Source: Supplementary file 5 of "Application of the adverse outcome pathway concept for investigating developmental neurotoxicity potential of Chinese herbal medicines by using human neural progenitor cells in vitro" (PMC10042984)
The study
The authors plate neurospheres, free-floating balls of human fetal cortical neural progenitor cells, on poly-D-lysine/laminin-coated wells without growth factors. They expose them to extracts of two Chinese herbal medicines, Lei Gong Teng (LGT) and Tian Ma, and examine proliferation, migration, adhesion and differentiation.

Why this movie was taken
It is one of four time-lapse movies of plated spheres from the LGT experiment. The file has no descriptive caption or label. From file order it is probably the highest filmed dose named in the text, 0.1 mg/mL LGT, but this is unsure. One sphere is shown in a single greyscale transmitted-light view, with no fluorescent marker. Widefield microscope, 10x air objective; the methods state one image every 5 min over 24 h, though the file has 258 frames. Assay spheres are about 0.3 mm across at plating. No clock or scale bar.

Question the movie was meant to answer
How do the sphere and the cells at its edge behave on the coated surface during about the first day after plating in this condition?

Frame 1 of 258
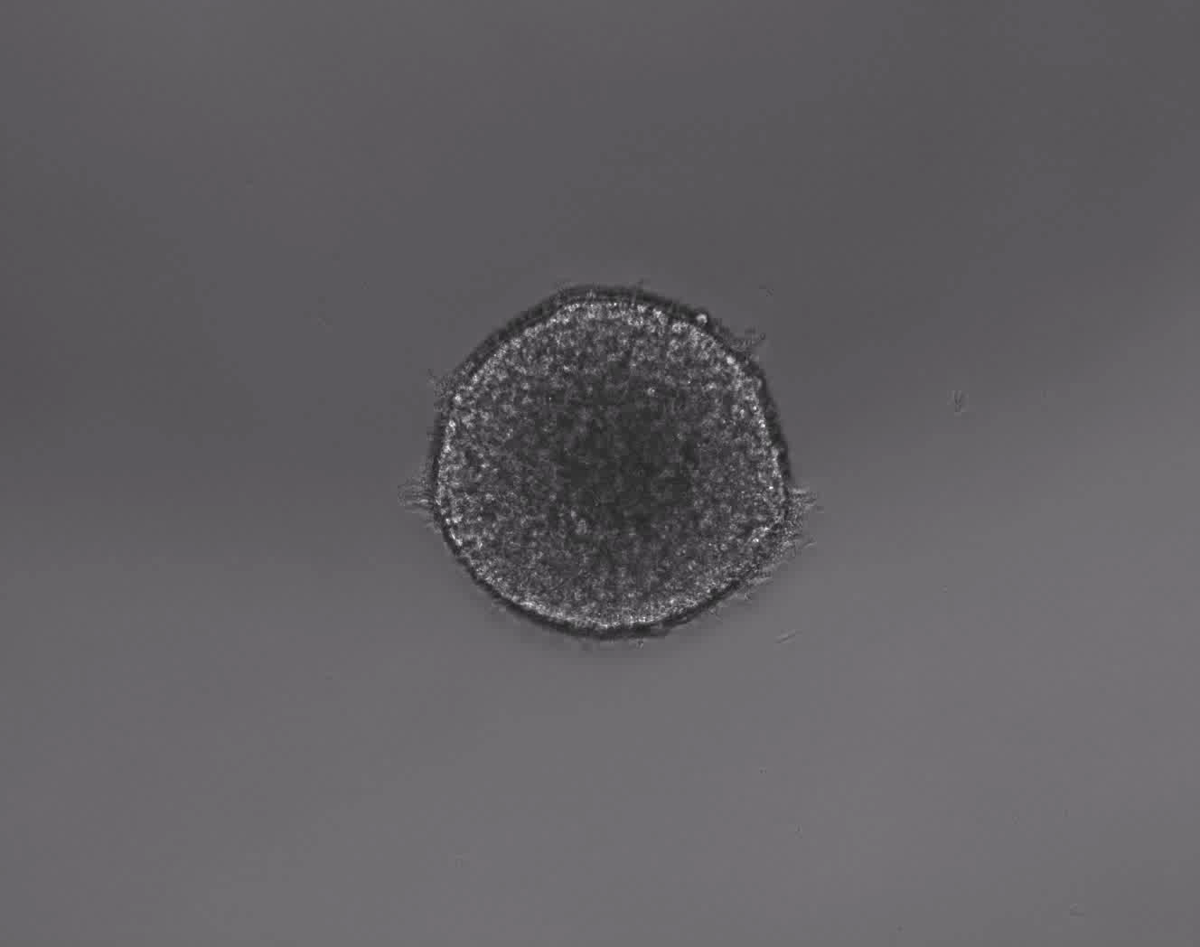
The neurosphere is a ball of human fetal cortical progenitors, radial-glia-like cells and their progeny, held together by cell-cell adhesion and matrix they secrete. In other work, spheres placed on laminin without growth factors attach through integrins, chiefly those containing β1. Rim cells then extend processes, and radial glia crawl outward in a radial corona that later-emerging young neurons use as a track, while many cells leave the division programme and differentiate. This movie asks whether that sequence runs in what is probably the 0.1 mg/mL LGT condition. Because the extract could impair adhesion, motility or survival, each step from attachment to outgrowth can serve as a readout.

At present the progenitors are still one compact, nearly round mass with a sharp rim, and no cell bodies have crossed onto the laminin. The dense centre mostly reflects how many cell layers light must pass through, so it is not evidence of a dying core. Rim cells have nevertheless begun to engage the surface: tufts of fine projections, probably filopodia or early processes, reach out at several places, most clearly on two opposite flanks. The sphere therefore seems to be in early attachment, before migration, although a still image cannot show how firmly it is anchored.

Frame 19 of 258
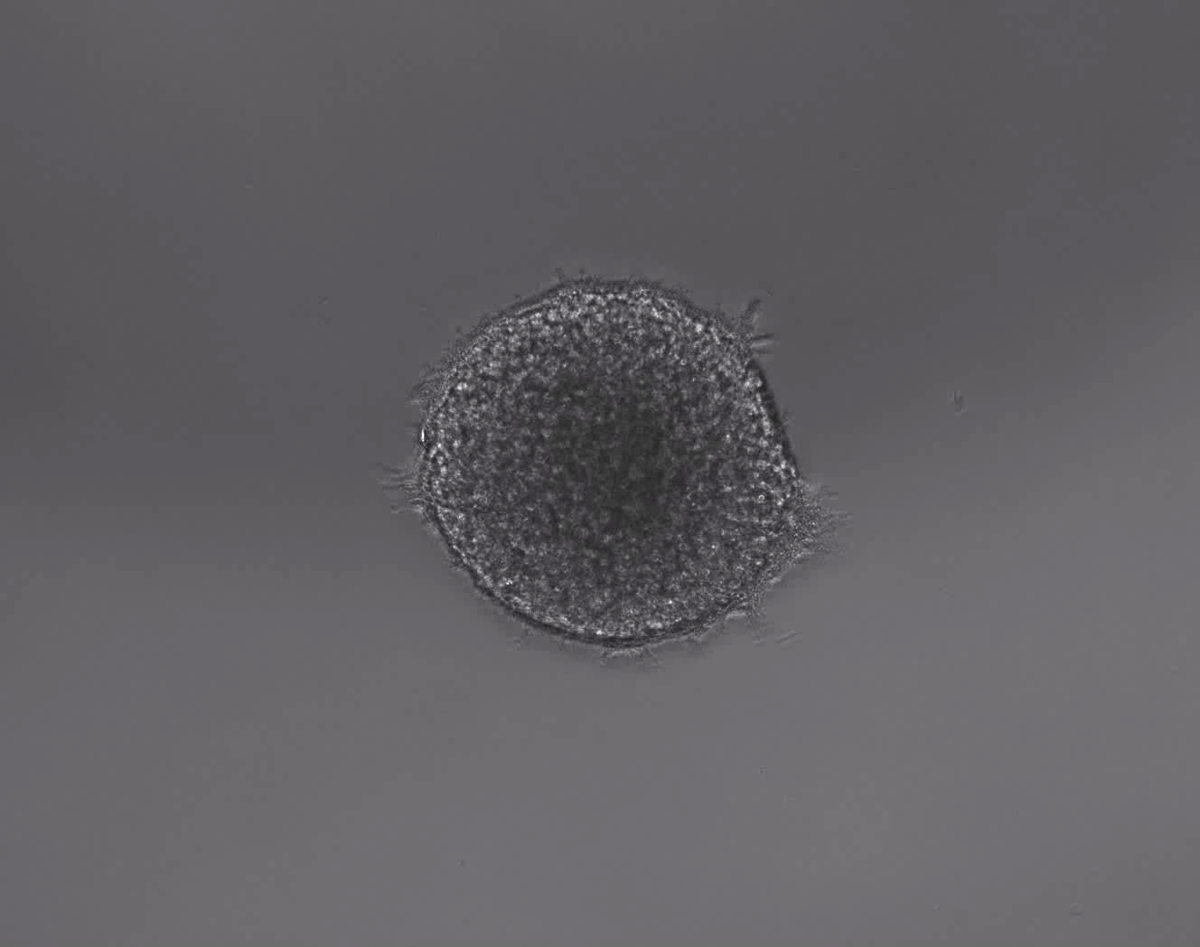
The sphere is now anchoring and starting to spread, as rim progenitors turn scattered contacts into a broader adhesive front. Over about 1.5 h, if frames are 5 min apart, the original tufts lengthen and fan out, and new short projections appear along the top and bottom. The sphere neither rolls nor drifts, so these contacts probably bear load, which supports the early-attachment reading.

The mass also widens gradually by roughly 5%, and its steep dark rim thins, mainly where projections are dense. Growth by division is unlikely to explain this so quickly. More probably, integrin-laminin adhesion and actin-driven protrusion are pulling edge cells down and flattening the ball, although a focus shift could add to the rim change. Between two tufts the margin straightens and stays sharp, as expected if cohesive tissue is held taut between adhesion sites. No cell body has left yet, so whatever the extract's dose, it has not blocked initial adhesion or protrusion.

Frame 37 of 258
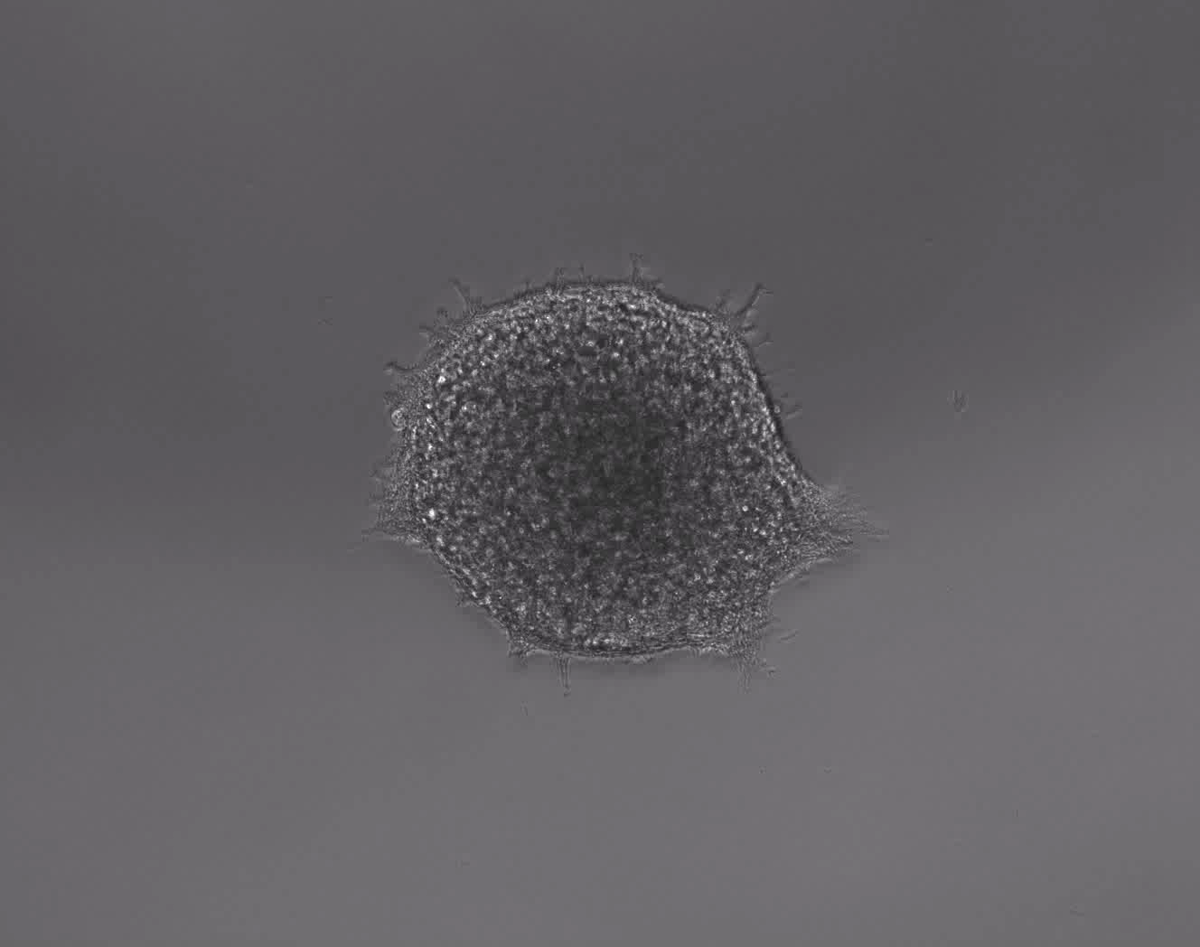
The rim progenitors are now pulling the tissue outward at their strongest adhesion sites, turning a round ball into a many-cornered, flattening mass over about 1.5 h, if frames are 5 min apart. The leading flank moves first: its tuft becomes a tapered cone of granular tissue ending in a fan of fine processes, and a second corner forms beside it. Separate spikes then lengthen along the lower edge, and the opposite flank spreads later as a thin, fringed border.

Between anchors the margin straightens or curves inward, the shape expected when contractile actomyosin and cell-cell adhesion resist point-like traction. This strengthens the taut-tissue reading. The mass widens mainly along the axis joining the two flanks, and the dark core fades somewhat, consistent with thinning, though focus could contribute.

Cells in the cone seem to advance together; none has clearly detached and migrated. A rounded body at the trailing rim could be a loosened, dividing or dying cell. Traction and spreading therefore continue in this condition.

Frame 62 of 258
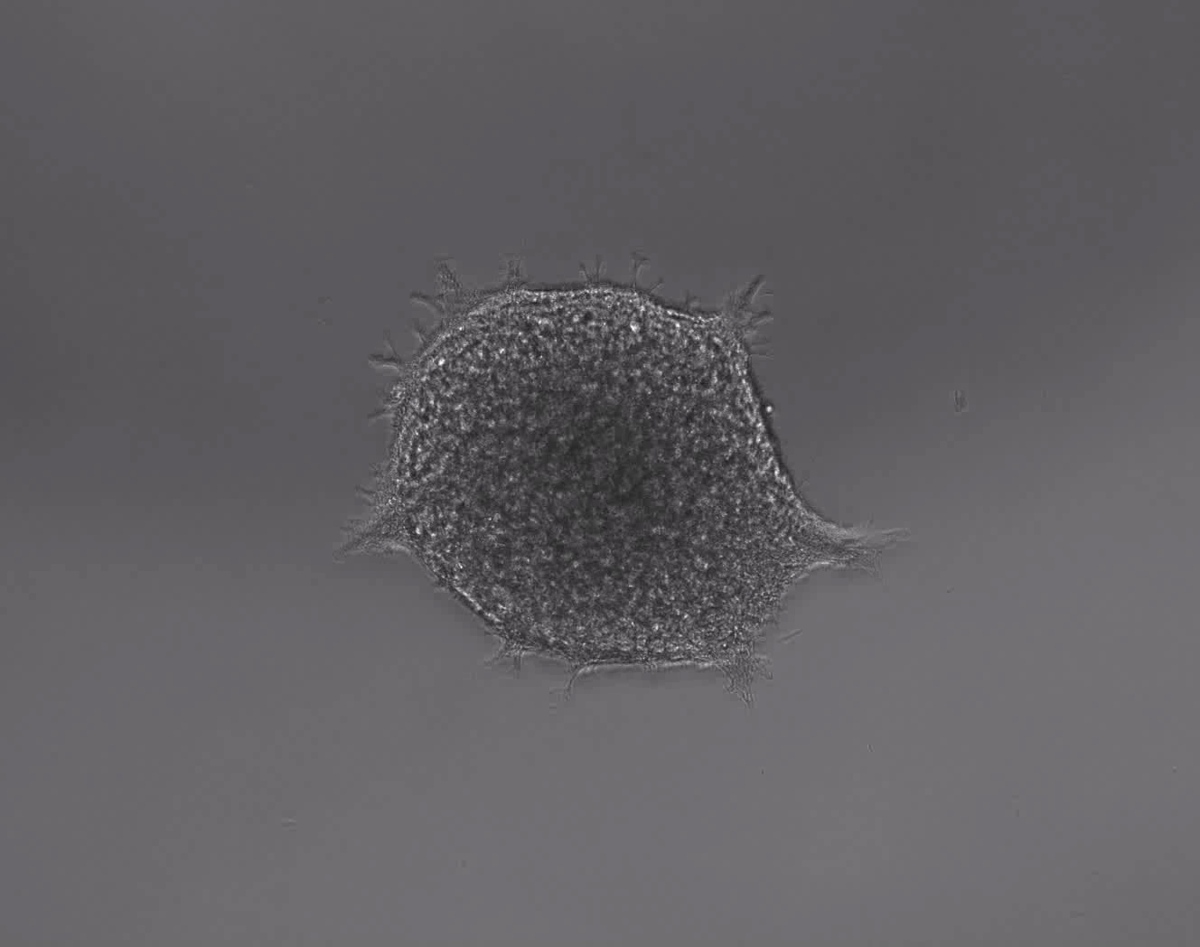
The rim progenitors are now concentrating their grip into fewer, stronger anchors rather than spreading evenly. Over about 2 h, if frames are 5 min apart, the leading cone gradually narrows into a taut stalk while its fine tips advance only by roughly a cell diameter. Later, the fringe on the opposite flank gathers into a pointed corner. Neighbouring processes probably bundle as actomyosin tension aligns them and weak contacts release. The margins beside the cone and upper corner become straighter or more concave, which again fits cohesive tissue pulling against point anchors.

Around the upper rim, thin spikes become thicker processes with splayed or branched tips, resembling exploratory growth-cone-like endings on radial glia or young neurons, though shape alone cannot identify the cells.

The main mass barely widens, so body spreading has slowed while processes mature. No cell body has clearly travelled out onto the laminin. In two of the three sister spheres filmed for the same experiment, a dense corona of long processes with separate cell bodies is already present at this stage; the third has a full ring of longer processes. This sphere is therefore behind its sisters. An extract effect could explain that, but the sister movies carry no dose labels.

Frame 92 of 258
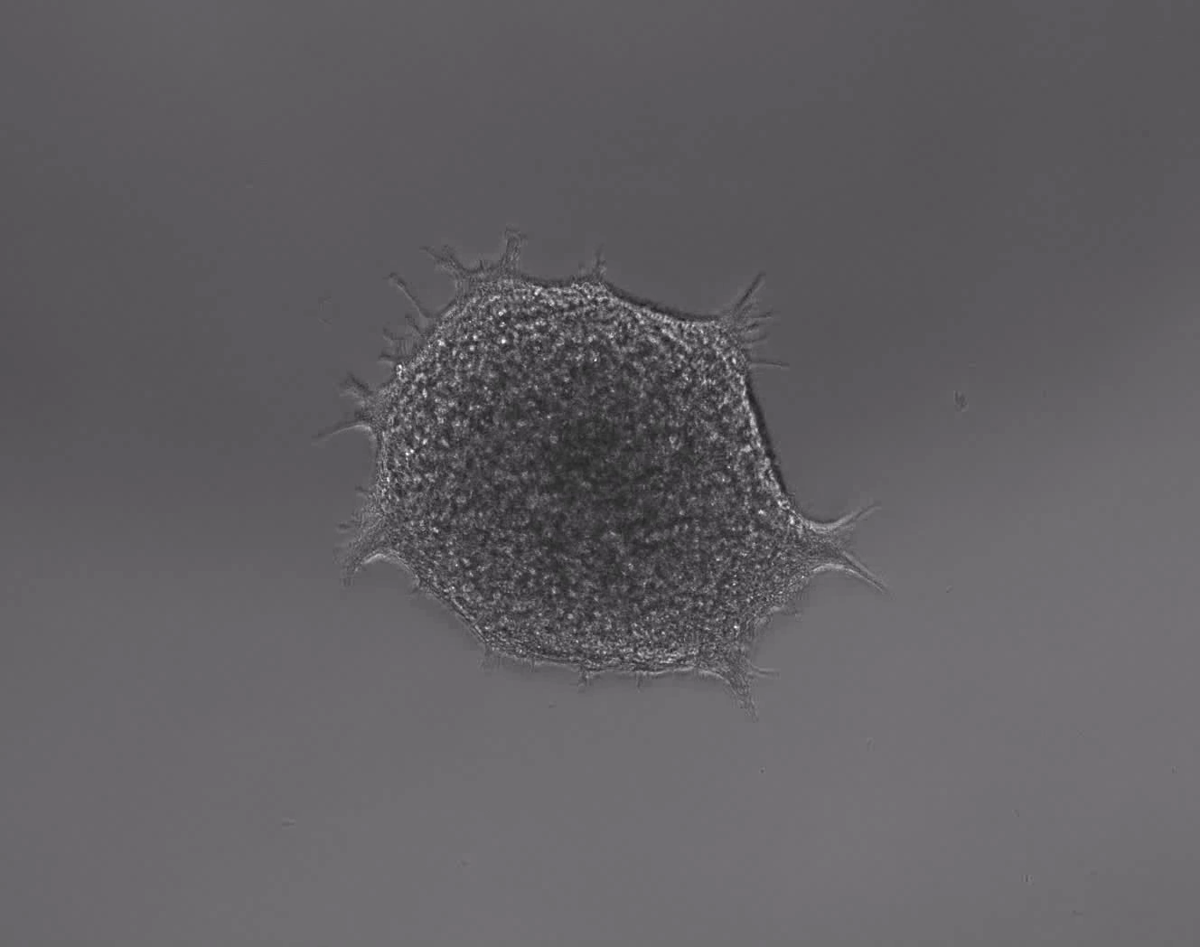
The rim progenitors are redistributing their grip: their longest anchor partly gives way while tissue spreads on the opposite side. Over about 2.5 h, if frames are 5 min apart, the leading stalk first keeps reaching outward. Then, about 15–20 min before the end, its long middle strands are lost within a single interval (about 5 min), leaving two diverging, shorter processes. A loss that abrupt suggests that traction exceeded the hold of some integrin-laminin contacts, although rapid collapse of their actin or microtubule support could also make them withdraw. The earlier "stronger" anchor was therefore not a stable one.

On the opposite flank and nearby upper rim, processes lengthen and branch, and tissue fills in at their bases as the margin advances about a cell diameter. This looks like protrusions being converted into collective spreading. Two upper spikes are reduced to one by fusion or retraction, and the adjoining margin bows inward under tension.

Adhesion and motility machinery remain active, and the body now covers about a third more area than at the start. Still, no cell body has clearly migrated out alone, while sister spheres of the same experiment send out more and more processes or cells without losing any such anchor. A simple lag is thus becoming a less likely explanation.

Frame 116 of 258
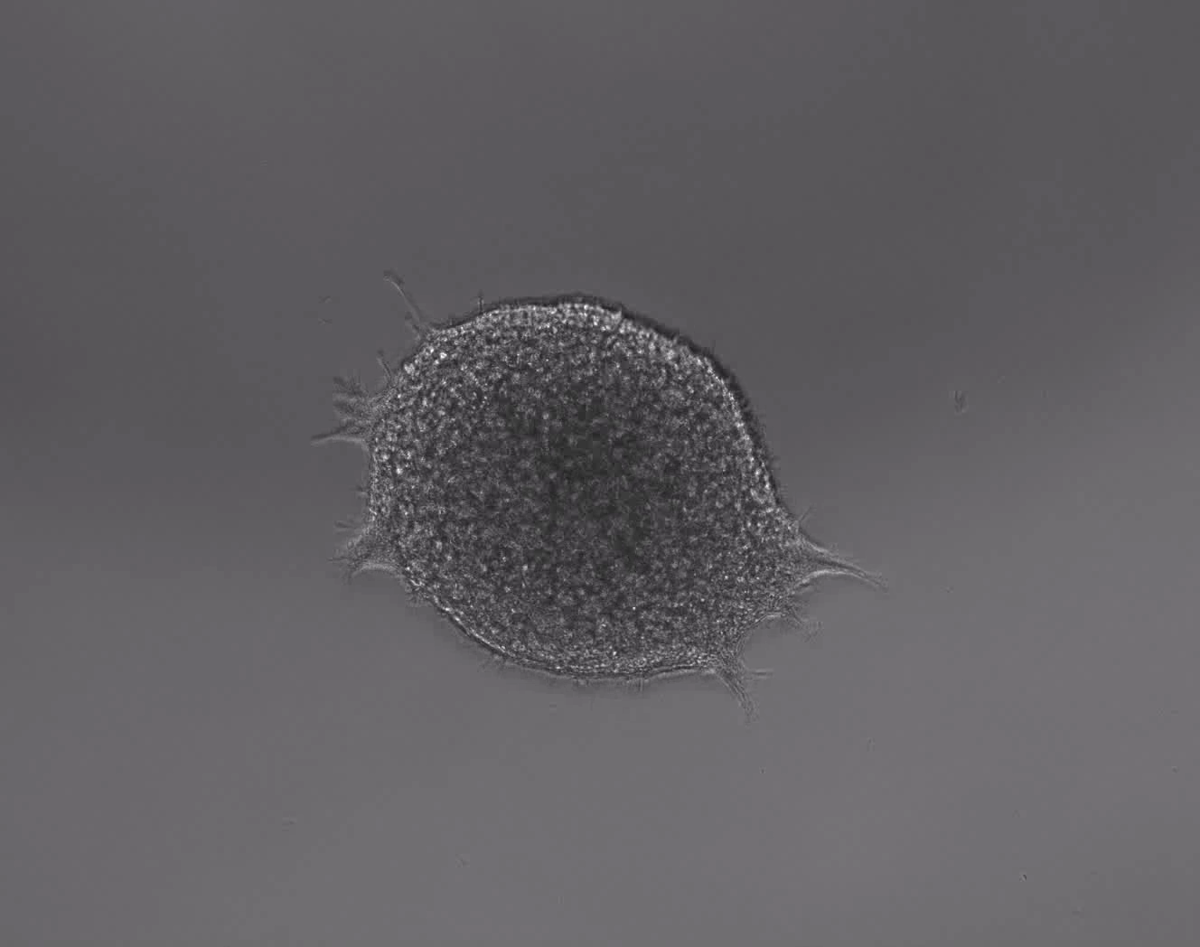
The sphere is now losing its hold on the laminin along its upper side in a series of sudden steps, and the freed tissue is recoiling into a ball. Over about 2 h, if frames are 5 min apart, the upper corner nearest the leading stalk lets go first, some 15 min in. Its whole fan of processes disappears within one interval (about 5 min), and the inward-bowed margins beside it straighten, then bulge. Nothing comparable follows for well over an hour. Then part of the upper rim beside the opposite flank loses its spikes in one step, and about 20 min later most remaining top-rim processes vanish just as quickly and that margin drops by about 5% of the sphere's height. Such fast rounding confirms that the anchors were holding cohesive tissue under tension, and it undoes the upper rim's spreading.

The leading stalk's two branches draw into one taper, while the opposite flank and lower corner hold. Fine bristles along the released edge show that rim cells still protrude, so lasting adhesion seems to be what fails.

Sister spheres of the same experiment keep extending their outgrowth at this stage, so losing anchors is not simply a lag before migration. LGT may weaken integrin contacts, perhaps because its constituent triptolide blocks transcription (PMC11507457) and short-lived adhesion proteins run down, but contractility outpulling normal contacts remains possible while the doses are unlabelled.

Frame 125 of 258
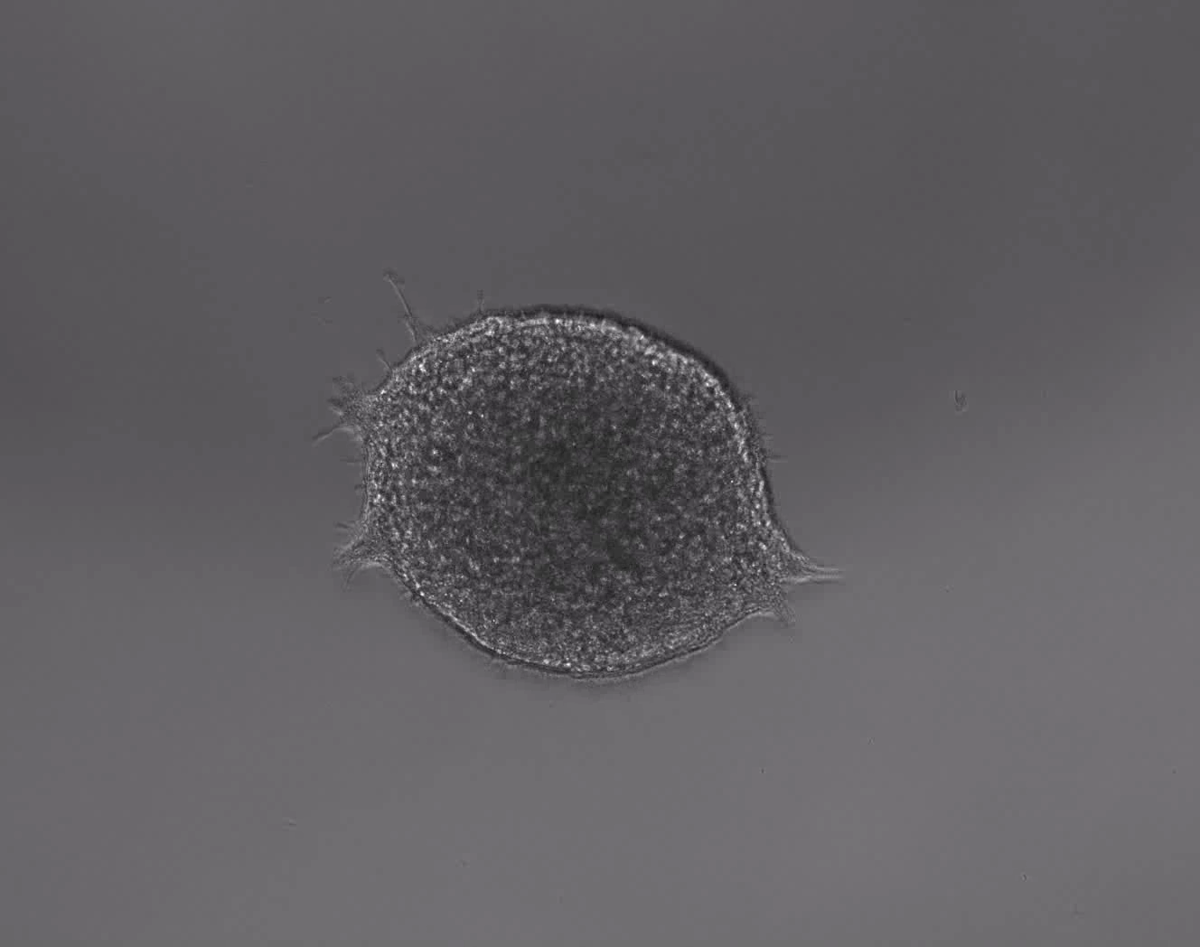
The sphere's anchors are now failing one after another, and the released tissue is rounding up. The upper margin sinks inward for about 25 min more and then stops. The lower corner beside the leading stalk, which had held until now, then lets go: its spike is intact in one frame and gone about 5 min later (if frames are 5 min apart), and the concave margin there smooths into a convex curve. In the last interval the leading stalk, unchanged in length until then, loses a third or more of its reach in one step.

This order suggests load-shedding: each lost contact probably leaves more of the tissue's actomyosin tension on the remaining ones. So abrupt a release looks like mechanical rupture or rapid retraction. Slower weakening, such as falling adhesion protein under LGT, could have primed it, but the movie cannot show that.

The opposite flank keeps its processes, and its margin edges slightly outward, as if the mass is being drawn toward its surviving grip. Fine bristles persist on the freed rim, so those cells can still protrude.

